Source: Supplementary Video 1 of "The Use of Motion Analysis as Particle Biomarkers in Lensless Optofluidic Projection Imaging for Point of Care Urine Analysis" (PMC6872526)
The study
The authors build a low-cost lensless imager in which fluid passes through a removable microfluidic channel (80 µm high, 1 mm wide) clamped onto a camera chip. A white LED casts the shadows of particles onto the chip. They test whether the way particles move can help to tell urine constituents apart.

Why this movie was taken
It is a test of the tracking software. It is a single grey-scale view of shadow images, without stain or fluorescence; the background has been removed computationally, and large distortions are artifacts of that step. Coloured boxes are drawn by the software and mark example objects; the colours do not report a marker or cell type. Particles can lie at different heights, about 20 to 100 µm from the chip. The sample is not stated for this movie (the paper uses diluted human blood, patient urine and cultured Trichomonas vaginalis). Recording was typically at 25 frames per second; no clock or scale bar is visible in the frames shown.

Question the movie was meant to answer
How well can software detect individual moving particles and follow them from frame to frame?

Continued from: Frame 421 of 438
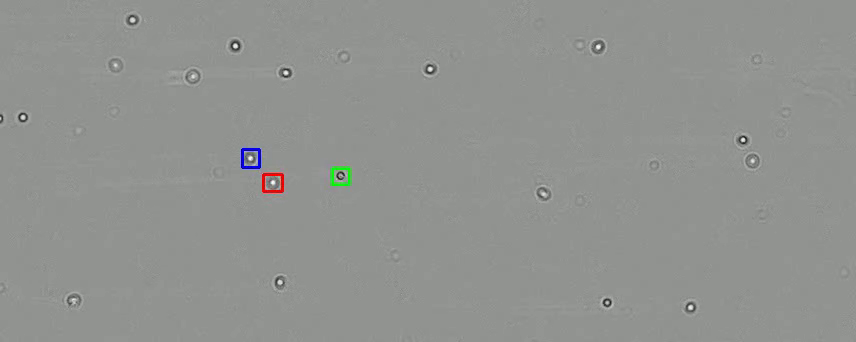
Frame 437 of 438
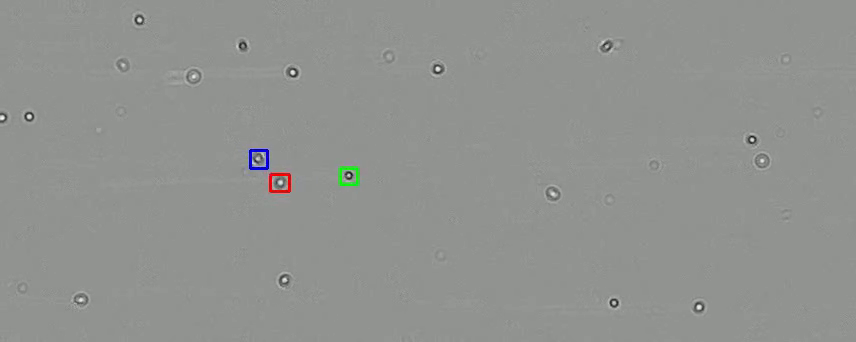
The near-wall shear completes the green-boxed cell's turn: its open C closes into a dark rim around a bright centre, nearly 20 frames after opening. The blue-boxed cell stays bright-centred for most of the interval, then dims and turns oblique at the end, about 50 frames after its last turn, while the red cell keeps its bright face. Until now blue had followed red by a few frames at three flips running; this time it turns first. Their periods are therefore close but not locked, as expected of two cells tumbling independently in nearly the same shear.

A faint cell crosses the downstream upper cell and emerges ahead. The slow cell splits obliquely as they overlap, but an isolated upper upstream cell narrows similarly, so tumbling suffices. The lower upstream cell still lags and drifts slightly sideways while rounding up, consistent with intermittent floor contact.

The arrested faint ring holds position and the original adherent cell barely creeps, fast cells travel about three to five times farther than sharp ones, and none clearly swims. The three boxed cells remain tracked despite turning, though three examples cannot establish overall accuracy.

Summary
Laminar flow carries a dilute suspension of unidentified particles, probably cells, through a shallow channel and sorts them largely by height. The file holds 175 different images, each shown for two or three frames, so its 438 frames span about 7 s if the images were taken at the typical 25 per second (about 17 s only if the file itself plays at 25 per second in real time). Sharply shadowed cells creep downstream, probably near the chip-side wall. Most fast, faint ones travel three to six times farther, probably nearer mid-height, and repeatedly overtake slow ones without visible deflection, as around frames 40, 65 and 250.

Between about frames 150 and 160 the flow quickens: most slow cells gain about 40% and fast ones about a third, and the new pace largely persists. Wall shear appears to tumble the slow cells, which alternate between round, bright-centred and oblique, split faces. The red-boxed cell flips six times, near frames 47, 120, 200, 263, 323 and 385. One upper upstream cell creeps at about a tenth of its neighbours' pace while another crosses its shadow (frames 186–250) without sticking. No cell clearly swims.

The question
The movie answers it partly. The software follows three slow cells from beginning to end, with a box for each in every frame and no identity swap, even as their appearance changes. Turning upsets localization more than identity: the red box slips about half a cell off its target at four of the six flips (near frames 120, 263, 324 and 384), each time recentring within a few frames. The green box changes shape near frame 86 around an almost unchanged cell.

The harder cases are not shown. No fast, faint cell is boxed, and neither member of the crossing pair is boxed. Background subtraction is a further hazard: a cell that rests in one place leaves a reversed-contrast ring there even before it arrives. The boxes mark examples only, so missed cells, false detections and overall accuracy cannot be judged without an independent count and hand-traced paths.

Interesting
1. Tumbling follows the flow. After the flow quickens, red's flips come about every 60 frames instead of 70–80, and several other cells' gaps shorten by about 15–30%, roughly as expected if flipping scales with shear (fairly confident). Blue keeps nearly the same period as red. Beads and red-cell discs at several known flow rates would test this.

2. One downstream cell stops alternating near frame 211 and keeps a barred, flow-aligned face until it leaves. It may roll on edge like a wheel; red cells in other shear experiments tumble or roll depending on conditions [PMC8767062] (moderately confident). A side view would separate rolling from a fixed tilt.

3. A faint downstream cell creeps at about half the slow cells' later pace and comes to rest near frame 275, staying put to the end. The faint ring seen there from the start has reversed contrast and is its subtraction trace. The cell probably sticks to a wall (moderately confident); a coating that blocks adhesion would test this.

4. The lower upstream cell slows to about half its neighbours' pace after about frame 335 and drifts sideways while turning. Floor contact is my best guess; weak motility is less likely (low confidence). Stopping the flow would test this: a swimmer should keep moving, and immobilized cells would provide a control.

